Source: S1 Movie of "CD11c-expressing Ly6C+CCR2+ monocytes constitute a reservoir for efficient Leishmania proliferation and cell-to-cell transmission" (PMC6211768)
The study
The authors study the parasite Leishmania major, which lives and multiplies inside phagocytes. They ask which host cells harbour fast- or slow-proliferating parasites, and how parasites come to infect new host cells, using mouse skin infections and cell cultures.

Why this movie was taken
It is part of the cell culture work on infection of new host cells. Mouse peritoneal macrophages were infected with fluorescently labelled L. major for 24 h and then filmed by time-lapse microscopy with a 20x dry objective. Grey is the transmitted light image of the cells; green is the parasite fluorescence (the exact fluorophore is not stated for this movie). Three separate examples are shown side by side. Images were taken every 10 min. The printed clock runs from 00:00 to 16:30 and is labelled "min", but 100 frames at 10 min intervals fit hours:minutes, about 16.5 h. Scale bar 20 µm.

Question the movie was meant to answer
What happens to infected macrophages and their parasites over time, and how do parasites get into new host cells?

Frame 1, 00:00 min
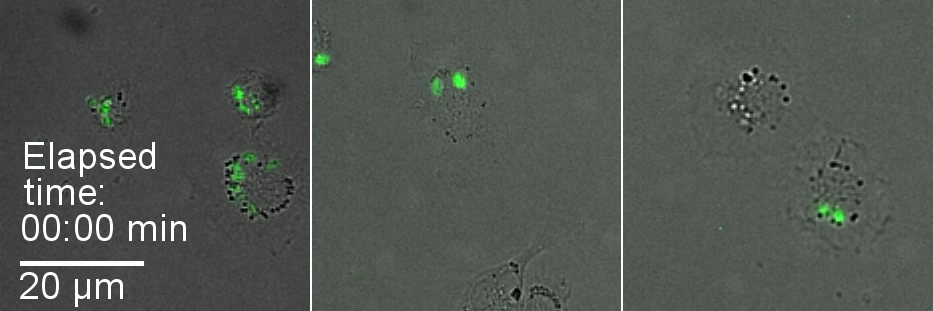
These peritoneal macrophages are professional phagocytes: they engulf particles by wrapping actin-driven membrane around them, then fuse the new vacuole with lysosomes to digest the contents. *L. major* exploits this route. From other work, promastigotes taken up by a macrophage transform within a day or so into small, round, non-swimming amastigotes, which survive and divide in acidic, phagolysosome-like vacuoles. Because amastigotes cannot actively invade, each new host must take them up. The film can test whether a dying host releases them, whether they pass directly between living cells, or whether a neighbour engulfs them along with host remains.

After 24 h of infection, the macrophages already carry different loads. In the first example, three cells hold several parasites each, packed to one side of the cell body. In the second, a cell holds two compact parasites. In the third, a macrophage with two parasites lies close to one without parasite signal, a possible donor and recipient. The larger hosts remain adherent, with thin, spread margins and dark granules (probably lipid droplets or lysosome-related vesicles) around the cell centre, so they look intact; the smaller, more compact hosts in the first example may be less well spread. One frame cannot show whether the parasites are dividing or how healthy their hosts are.

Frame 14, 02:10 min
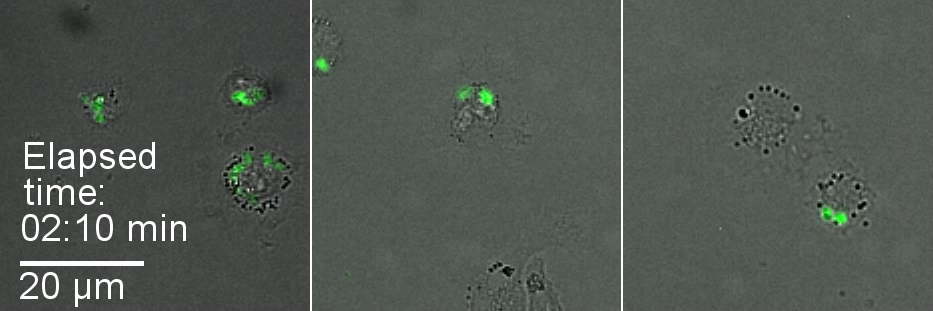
The infected macrophages are still behaving as live, motile cells, and none has visibly released or handed over a parasite. In the second example, the host pushes out and withdraws thin lamellae and a pointed protrusion, probably by actin assembly and actomyosin contraction, while both parasites travel with its cell body. This suggests they are held in vacuoles inside it. By 02:10 this body looks more compact and coarsely textured; that could be a passing contraction or early loss of spreading, and focus drift also alters texture.

In the third example, the donor keeps its two parasites at the side facing away from its neighbour, even though faint membrane now lies between the two cells. The neighbour's granules have rearranged into a ring, but it has gained no parasite signal, so proximity has not been enough for transfer so far.

Parasite clusters in the first example shift within their hosts. No division is evident, which is unsurprising over two hours, since amastigotes typically divide slowly.

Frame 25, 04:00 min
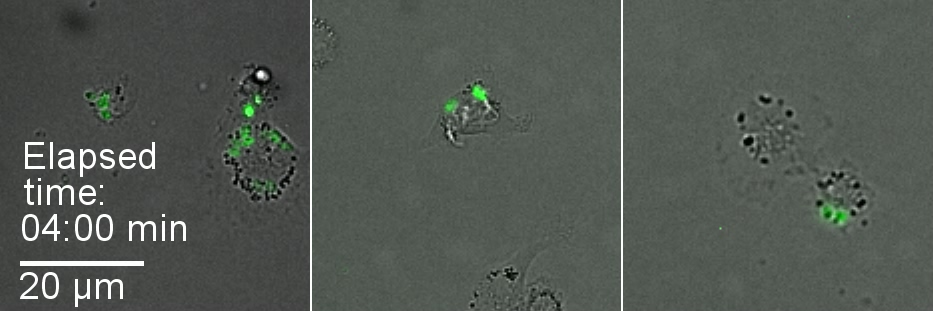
The smaller host beside the large infected macrophage in the first example is probably dying. Its body becomes coarsely granular around 03:00, and by 03:20 it carries a rounded, refractile swelling, consistent with a membrane bleb formed as the cortex fails. Its parasites then spread out from their tight cluster, and by 04:00 the brightest sits at the side facing the large macrophage. That neighbour, itself already heavily infected, stretches toward the failing cell by 03:40, then rounds up again while staying close. It may be sensing "eat-me" signals such as exposed phosphatidylserine, which this film does not label. Transmitted light cannot show whether the parasites are still enclosed by host membrane, and no uptake is clear yet.

In the second example, the host repeatedly spreads and contracts with both parasites aboard, so its earlier compaction looks like reversible motility rather than loss of spreading. In the third, the neighbour extends ruffles near the donor, yet remains parasite-free.

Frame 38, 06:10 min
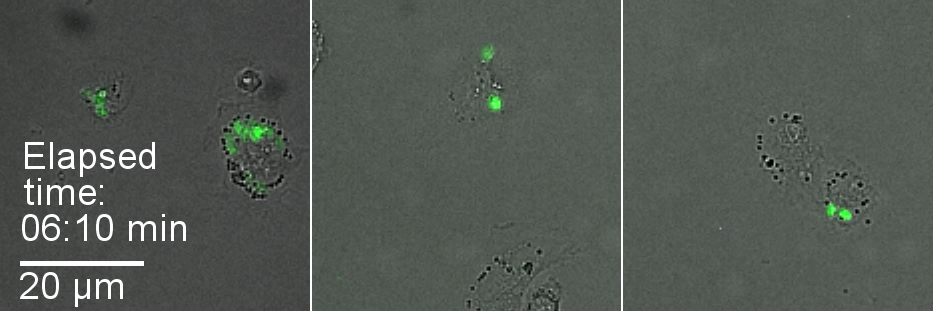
The large macrophage in the first example has taken up the dying neighbour's parasites. At 04:10 their signal lies in two refractile bodies, one already over the macrophage's own parasites and one still strung out toward the corpse. By 04:40 both lie within the macrophage's ring of granules, probably engulfed parasites with host remains. Their refractility has gone by 04:50, and one bright parasite can again be picked out, so the transfer took well under an hour. That parasite then stays with the macrophage as it moves, while the dead cell's remnant is left as a compact body without parasite signal. This favours piecemeal phagocytosis of parasites with parts of their host over engulfment of the whole corpse; whether host membrane still wrapped them is unresolved.

The second host contracts, then flattens by 05:30 with large, clear, vacuole-like compartments, and its parasites move farther apart. Its faint outline at 06:10 is probably defocus rather than loss of integrity, because the cell was well spread at 06:00 and a neighbouring macrophage fades in the same frame. The large vacuoles could still be an early sign of stress.

In the third example, the neighbour's lamellae reach the donor, but both parasites stay put: contact with an intact host still yields no transfer.

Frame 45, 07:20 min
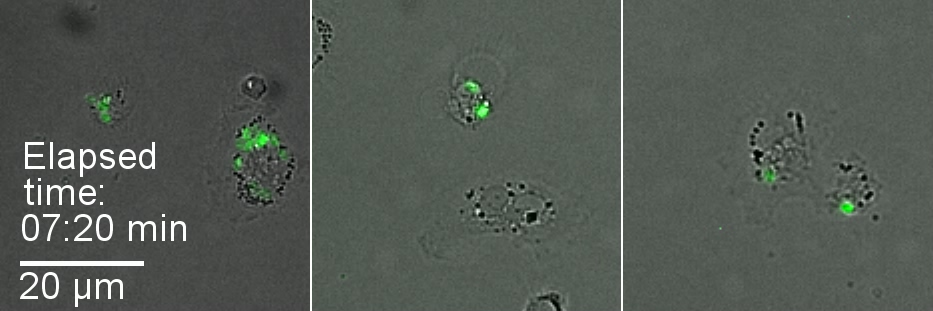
Two host cells reach turning points. In the third example, a parasite changes host: both are still in the donor at 06:20, one lies at the cell contact at 06:30, and by 06:40 it sits within the neighbour. It stays there as the cells, still bridged by a thin strand at 07:00, separate by 07:20, leaving one parasite in each. So contact did eventually yield transfer. The donor has been compact for hours, yet it shows no blebbing or coarse granulation and keeps its ring of granules before and after. The neighbour may therefore have bitten a parasite-bearing piece from a living donor, a route known for bacteria passed between living macrophages (PMC4786427), although a donor failing without visible signs is not excluded.

The second host dies abruptly. It is clearly spread with large vacuoles at 06:20. By 06:40 it has rounded up with a small bleb, at 06:50 several large blebs surround it, and by 07:00 thin, clear membrane balloons enclose a shrunken granular core, suggesting lytic death, primary or following apoptosis. Faint fibres radiate from the corpse from 07:00, probably retraction fibres left attached as the host rounded up. Both parasites stay in the corpse rather than dispersing. A parasite-free macrophage now lies nearby, without taking them up.

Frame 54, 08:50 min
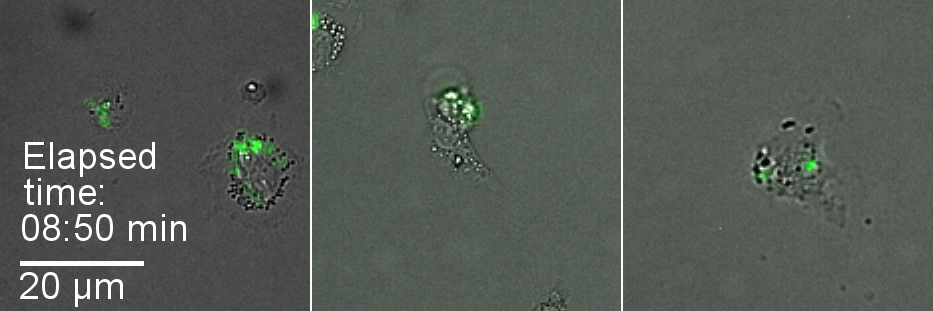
The recipient in the third example now appears to merge with or engulf the rest of its donor. The two cells remain apart until 08:00, but by 08:10 a granule-lined bridge joins them. The donor's parasite still holds its place at 08:30; by 08:40 it has jumped about 5 µm into the neighbour's territory together with the donor's granules, and at 08:50 one body carries both parasites at opposite sides. A two-step uptake, first a bite and then the remainder, would explain this. However, the donor never blebbed or became refractile, and no large, rounded phagosome is visible afterwards, so fusion of two living cells is a serious alternative to efferocytosis. One cell lying over the other could also look similar; if both parasites stay with one moving cell, overlap becomes unlikely.

In the second example, the parasite-free macrophage stretches from 08:00, advances and meets the corpse by 08:50, probably guided by signals from the dead cell. The parasites are still within the corpse, so this is contact, not yet uptake. The other infected macrophage beside this field, visible there from the start, moves back into view with its parasite.

The first example's large macrophage stays adherent and retains its heavy load.

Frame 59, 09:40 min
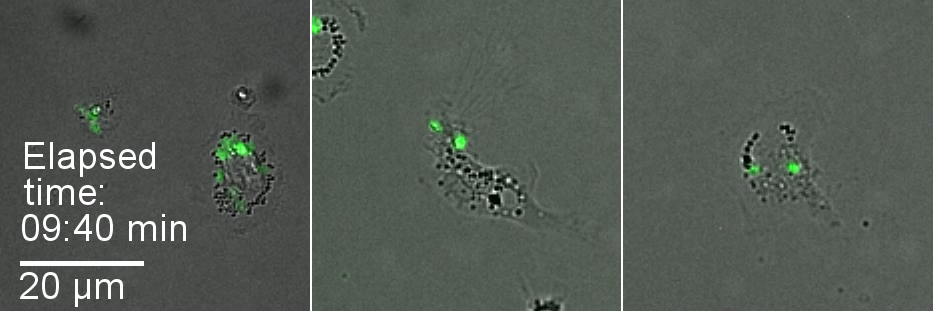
The macrophage in the second example is pulling the corpse apart, but uptake of the parasites is not yet clear. The corpse's thin membrane balloon is still faint at 09:00 and gone by 09:10, while its core breaks into separate refractile bodies, two carrying parasite signal, held at the macrophage's end. The macrophage keeps a long process on the opposite side at 09:00-09:10, perhaps an anchor while actomyosin pulls on the remains: the brighter parasite shifts about 6 µm toward the macrophage's side between 08:40 and 09:40. By 09:40 both parasites lie beyond the macrophage's granules, beside pale debris. The fine lines fanning out beyond them are probably not a phagocytic sheet but retraction fibres of the dead host, since similar fibres radiated from the corpse before the macrophage arrived. Focus also shifted, so a thin enclosing membrane could be missed. No parasite swam off; both remain with the host debris.

In the third example, both parasites remain within a single spread outline, and the dark granules form an arc beside one of them. No separate donor reappears, which favours uptake or fusion over overlap, although the cell has hardly moved.

The first example's macrophage contracts and respreads, keeping its parasites.

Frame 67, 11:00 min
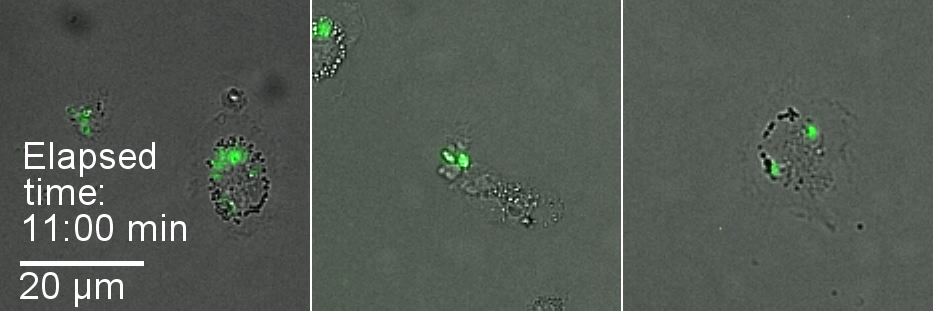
The macrophage in the second example has still not taken up the parasites. By 09:50 its granular body shifts away and spreads on the far side, and by 10:20 both parasites sit in a separate clump of refractile corpse fragments, joined to the macrophage by a narrow neck at most. The fan of fine fibres stays in place beyond the clump while the macrophage moves, as expected of retraction fibres left on the substrate by the dead host. The macrophage stretches back to the clump by 10:40 and still touches it at 11:00. The brighter parasite has meanwhile moved 2-3 µm farther in the direction it was pulled before, so the corpse gives way to traction but is not swallowed. Repeated pulling without closure may mean that residual adhesion or debris size stalls engulfment, although focus drift, which flips granule contrast, could hide thin enclosing membrane.

In the third example, both parasites move with one cell as it extends lamellae in changing directions and its granules form an arc. No donor re-emerges, making simple overlap less likely.

The first example's macrophage sends membrane to the parasite-free remnant around 10:30, then withdraws without engulfing it. Its parasite load shows no clear change.

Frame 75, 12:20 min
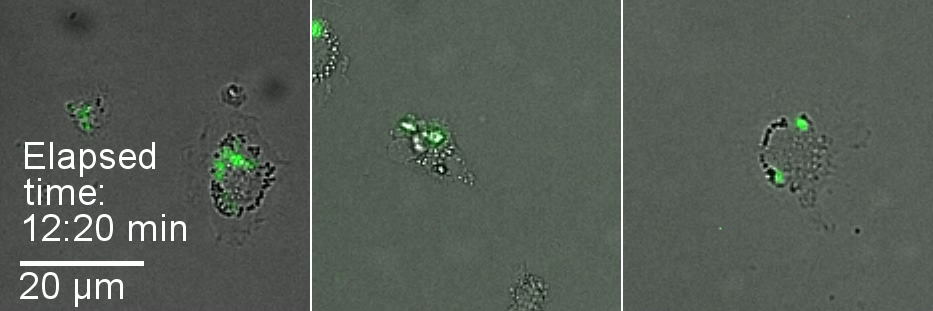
The macrophage in the second example moves both parasites along with the corpse fragments as it migrates, a stronger sign of a firm hold than its earlier slow pulling. Until 11:30 its body stays stretched beside the clump, which barely shifts before 12:00. At 11:40 it spreads toward the parasites, and by 12:10 it has a broad lamella ahead of them and a thin tail behind, the polarity of a migrating cell. The brighter parasite advances about 5 µm by 12:10 and about 6 µm more by 12:20, when the tail has been drawn in and cell, parasites and refractile debris lie together on the lamella's side. After hours of slow hauling, the corpse's hold on the substrate has probably given way to actin-driven pulling. Granules now lie right against the parasites, but debris carried on the cell surface would look similar, so closure of the phagosome is unproven.

In the third example, both parasites keep their places at the ends of the granule arc in one spread cell, further supporting retention by the recipient. The first example's macrophage respreads without a clear change in load.

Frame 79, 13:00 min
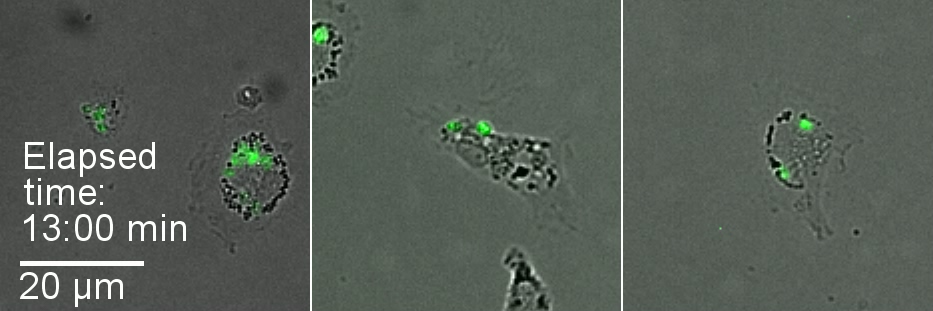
The second example's macrophage is now towing both parasites wherever it moves, which strengthens the case for uptake. Between 12:20 and 12:40 it reverses, spreading its granular body on the side where its tail had been, and the parasites follow by about 7 µm, most of it after 12:30. They then hold position while its body elongates. However, at 12:50 and 13:00 both parasites still sit at its margin beside corpse material, rather than among its central granules. Firm adhesion to the surface or a partly closed phagosome could produce the same towing, and focus changes blur the boundary.

A small body with parasite signal crosses this field from 12:30 to 12:50, away from any visible host. It is probably a free parasite or infected debris; no cell captures it.

The third example's recipient extends a long process and retains both parasites. The first example's macrophage sends thin membrane close to the parasite-free remnant without engulfing it, and keeps its load.

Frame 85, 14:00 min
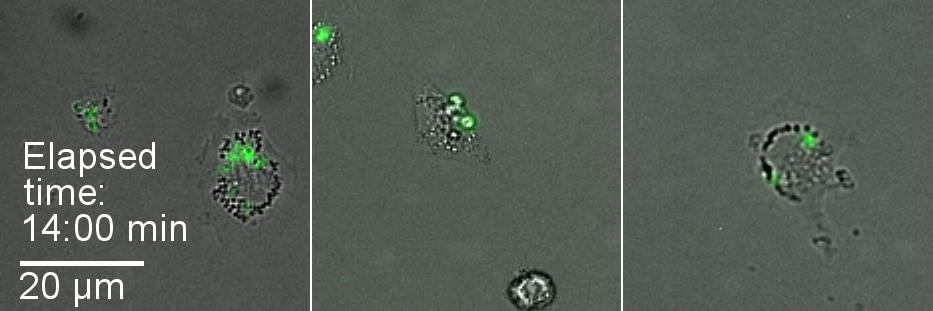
The macrophage in the second example moves past its parasites rather than clearly carrying them inside, which weakens the uptake case I built on towing. At 13:10-13:20 its granular body stretches away, leaving both parasites at the opposite tip with a corpse fragment between them. It spreads a lamella around that tip by 13:30, and by 13:40 the body has crossed to the other side, trailing a long tail that has thinned to a faint line by 14:00. The parasites stay at its flank, swing round and draw slightly closer together. This suggests they are bound to its surface or in a partly closed phagocytic cup, although a peripheral vacuole could look similar.

Nearby, a macrophage without visible parasites rounds up between 13:40 and 14:00, from contraction, detachment or early death; the film cannot yet distinguish these.

The third example's recipient ruffles and partly retracts its process, keeping both parasites. The first example's macrophage retains its load, leaving the remnant uneaten.

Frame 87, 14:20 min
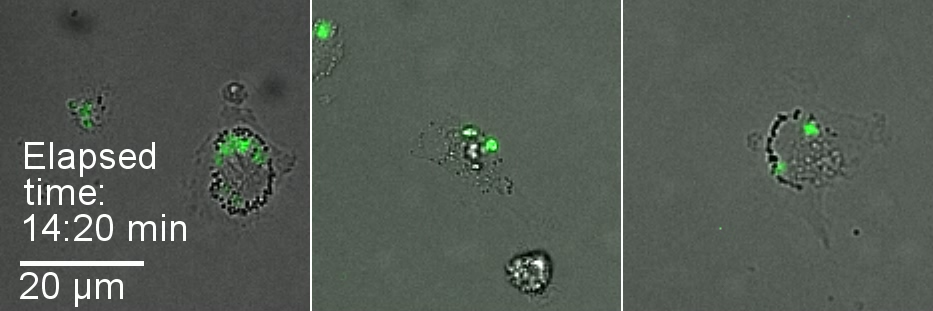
The rounded macrophage in the second example shows that it is still alive and motile: at 14:10 it sends a granule-filled protrusion toward the parasite-bearing cell, then draws it back by 14:20. Granules entering a broad extension fit actin-driven spreading better than a clear death bleb, so contraction or loosened adhesion now explains its rounding better than early death. It has not reached the parasites.

The parasite-bearing macrophage spreads into a long, very thin sheet, and both parasites shift about 5 µm with it while keeping the corpse fragments between them. By 14:20 they lie nearer the middle of its length, but still along one edge. This is again compatible with surface attachment, a partly closed phagosome or a peripheral vacuole; defocus also thins its granule pattern, so this does not settle uptake.

The third example's recipient keeps both parasites, and the brighter one is probably growing: its total fluorescence is now about a quarter higher than at 13:00, while its companion in the same cell is unchanged, which argues against a change in illumination. It still looks like a single body. The first example's macrophage ruffles toward the remnant without engulfing it, its load unchanged.

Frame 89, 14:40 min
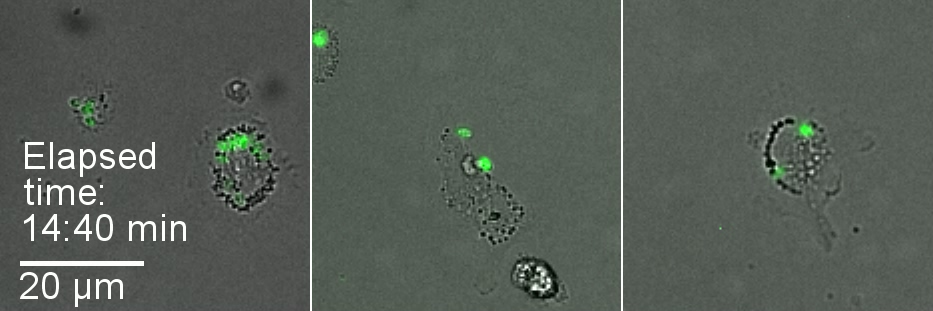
The macrophage in the second example advances toward its rounded neighbour and leaves its parasites lagging at its rear flank. Its granular body extends away from them by 14:30 and gathers into a ring at the leading end by 14:40. One parasite shifts about 3 µm with the adjoining corpse fragment, mostly before 14:30, while the other barely moves, so their separation grows from about 4 to 6 µm. The two therefore do not share one tight vacuole; surface attachment or separate, incomplete cups fit best, although stretched peripheral vacuoles could behave similarly.

A dark body travels forward inside the granule ring. It is probably the large dark inclusion that this macrophage has carried since long before it met the corpse, so it is no evidence of swallowed corpse material. The macrophage's own contents move ahead while the parasites and corpse fragment trail, which again suggests that these are held less securely than internal organelles.

The rounded neighbour sends another granule-filled protrusion toward this cell at 14:30 and withdraws it by 14:40, without clear contact or transfer.

The third example's recipient keeps both parasites as its side ruffles shrink, and the first example's macrophage keeps its load.

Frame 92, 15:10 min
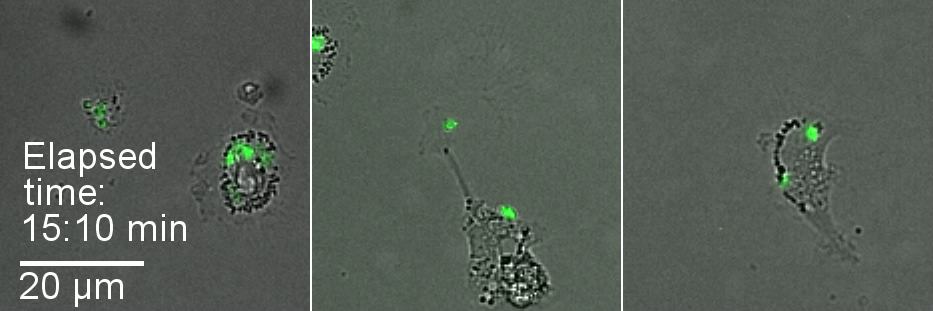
The macrophage in the second example leaves one parasite behind, which shows that this parasite had not been securely engulfed. As the cell migrates toward its rounded neighbour, its rear narrows to a thin, granule-tipped tail by 14:50, while that parasite, now with a refractile outline of its own, drifts about 3 µm the other way. The other parasite follows the cell in two steps, mostly 14:40-14:50 and 15:00-15:10, so the pair separates from about 6 to 17 µm. The stranded one was probably only surface-bound or in an open cup, though faint membrane around it could still tether it. The other remains at the margin, and the adjoining corpse fragment loses its refractile rim by 15:10, from engulfment or a focus shift.

By 15:10 the macrophage meets its neighbour, which looks less rounded; no parasite has crossed.

The third example's recipient lengthens its process and keeps both parasites. The first example's macrophage ruffles, its load unchanged.

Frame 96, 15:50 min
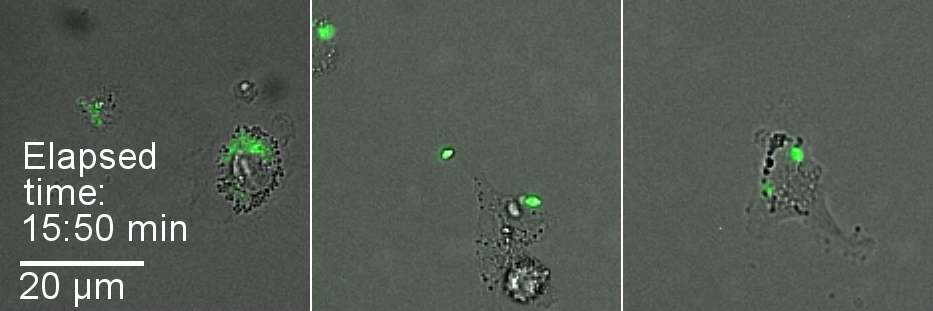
The macrophage in the second example still reaches toward the parasite it left behind with the thin tail formed as it migrated. At 15:20-15:30 the tail's granule-bearing tip lies about 3 µm from the parasite. By 15:40 parasite and tip have both moved toward the cell and lie closer together; the parasite comes back nearly 5 µm by 15:50, mostly between 15:30 and 15:40, as the tail fades. Retraction of a tail still joined to the parasite by thin membrane, probably driven by cortical tension or actomyosin, would explain this, though no join can be resolved and passive movement is possible. There is no recapture.

The other parasite stays at the cell margin, beside a corpse fragment that is refractile again from 15:20, so its dimming at 15:10 was probably defocus, not engulfment. The neighbour remains in contact but compact and rounded, and gains no parasite signal.

The third example's recipient ruffles and shortens its body while keeping both parasites, as expected of internal cargo. Its brighter parasite now gives about 40% more total signal than at 13:00, its companion no more, so one parasite appears to be growing without yet visibly splitting. The first example's macrophage retains its load without clear division or release.

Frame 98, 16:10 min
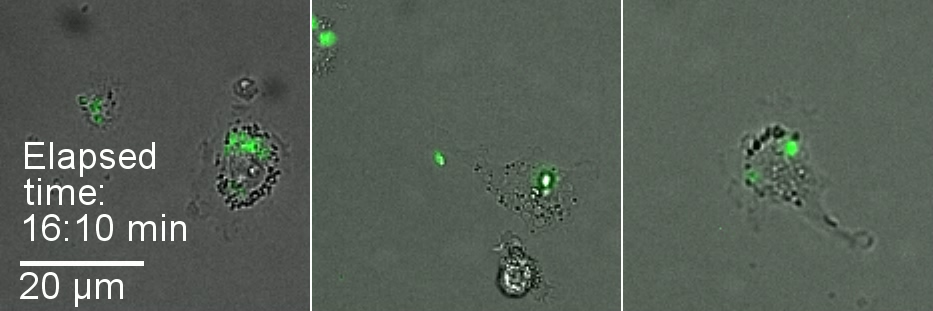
The macrophage in the second example finally spreads around the parasite it kept, the best evidence so far that it is enclosing it. By 16:00 it pushes a thin, curved lamella beyond that parasite. By 16:10 it has let go of its rounded neighbour and regrouped, so the parasite, shifted about 4-5 µm, now sits inside the outline with granules on several sides. The large corpse fragment is no longer distinct beside it, perhaps swallowed or overlapped. Yet the parasite's strongly refractile centre and dark rim suggest it lies at a different height from the thin sheet, so it could still rest on top; phagosome closure remains unproven.

The stranded parasite drifts slightly away while the macrophage's tail, clear beside it at 16:00, becomes faint, so it has not been recaptured. The neighbour sends out small, irregular projections but gains no parasite signal.

The third example's recipient thins its process to a knobbed strand and keeps both parasites, and the first example's macrophage keeps its load.

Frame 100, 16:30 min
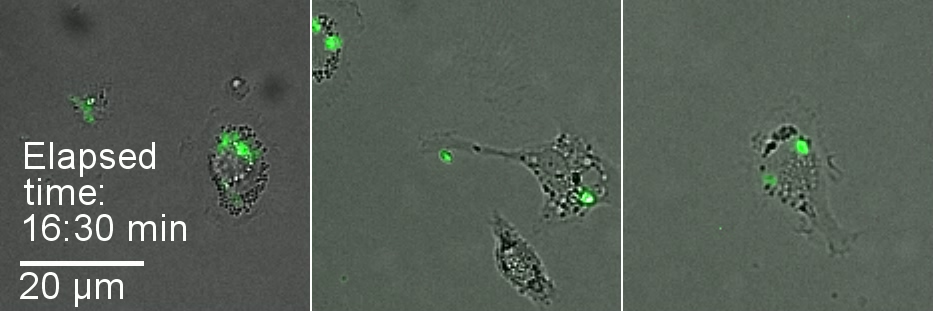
The second example's macrophage now carries its retained parasite as though it were internal cargo. As the cell migrates away from the stranded parasite, the retained one advances about 5 µm by 16:20 and 2 µm more by 16:30, staying among granules beside a large clear vacuole. Sharing their focus weakens the idea that it rides on top, so uptake is likely, though phagosome closure remains unproven. The stranded parasite barely moves, while the cell's long tail, with a flattened tip, lies alongside it; whether the two are attached is uncertain.

The rounded neighbour respreads into a spindle, confirming viability, without gaining parasite signal. The third example's recipient broadens its process and keeps both parasites; its brighter one ends with about 45% more fluorescence than at 13:00, consistent with growth inside a living host. The first example's macrophage keeps its load.

Across the film, one macrophage took up the parasites of a visibly dying neighbour, another probably internalised one of two from a corpse, and a third gained both from a donor that never visibly died. Mere contact often transferred nothing, and no parasite clearly divided.

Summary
Macrophages clear dying neighbours by wrapping them in actin-driven membrane, and *L. major*, which as an amastigote cannot actively invade, appears to use its hosts' phagocytic behaviour to change hosts. In the first example, a small host became granular and blebbed at 03:00-03:20. A large, already infected macrophage took its parasites in between 04:10 and 04:40, leaving a parasite-free remnant. In the second, a host rounded up at 06:40, blebbed and ballooned by 07:00 with both parasites still in the corpse. A macrophage reached it by 08:50, pulled the fragments several micrometres and handled them for hours. It left one parasite behind from about 14:50 and carried the other among its granules by 16:30, probably internalised. In the third, one parasite moved to a touching neighbour at 06:20-06:40; a bridge formed at 08:10, and the rest of the donor, with its second parasite, merged into that neighbour by 08:50. The donor never showed the signs of death seen in the other two. The recipient then kept both parasites while moving, and one appeared to grow. No parasite division was clear, and infected cells that survived stayed adherent and motile.

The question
The movie answers this partly. Some infected macrophages die, and neighbours can acquire parasites together with host material. The first example (03:00-04:40) shows this well. The second shows host death clearly (06:40-07:00), but uptake of only one parasite is likely, and only late (16:10-16:30). The third (06:20-08:50, retention to 16:30) shows transfer between touching cells, but from a donor that may have been alive; biting, whole-cell uptake and cell fusion all remain possible. Contact alone often transferred nothing. One small signal drifting free at 12:30-12:50 was not captured. Without death, membrane or phagosome markers, the film cannot establish the cause of death, phagosome closure, or whether parasites killed their hosts; three chosen examples give no frequencies.

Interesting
1. Transfer was piecemeal. The third example's recipient took one parasite about two hours before the rest of the donor, which had shown no blebbing. Living macrophages can pass bacteria by trogocytosis (PMC4786427), and something similar may happen here. Confidence in the sequence is high, in the mechanism low. Donors and recipients with differently coloured membranes, plus annexin V and a membrane-impermeant dye, would separate bites, engulfment of a dead donor and fusion.

2. The first example's macrophage left its victim's parasite-free remnant uneaten for about 12 hours despite repeated membrane approaches. Parasite-bearing parts may display stronger uptake signals, or the remnant may be stuck or the eater saturated. Confidence in the observation is good, in any cause low. Phosphatidylserine labelling and offering fresh corpses to loaded and unloaded macrophages would separate these.

3. Parasites fared differently. The second example's pair stayed fluorescent for over nine hours after host death without gaining signal, and was split, one probably internalised and one stranded. In the third example's recipient, the brighter parasite gained about 45% in fluorescence between 13:00 and 16:30 while its companion gained none. *L. major* amastigotes are known to enlarge before dividing (PMC3279510), so this may be growth toward division. Confidence in the signal change is good, in growth moderate, in viability of the corpse's parasites low. A viability reporter, a pH-sensitive dye and longer confocal imaging would test this.

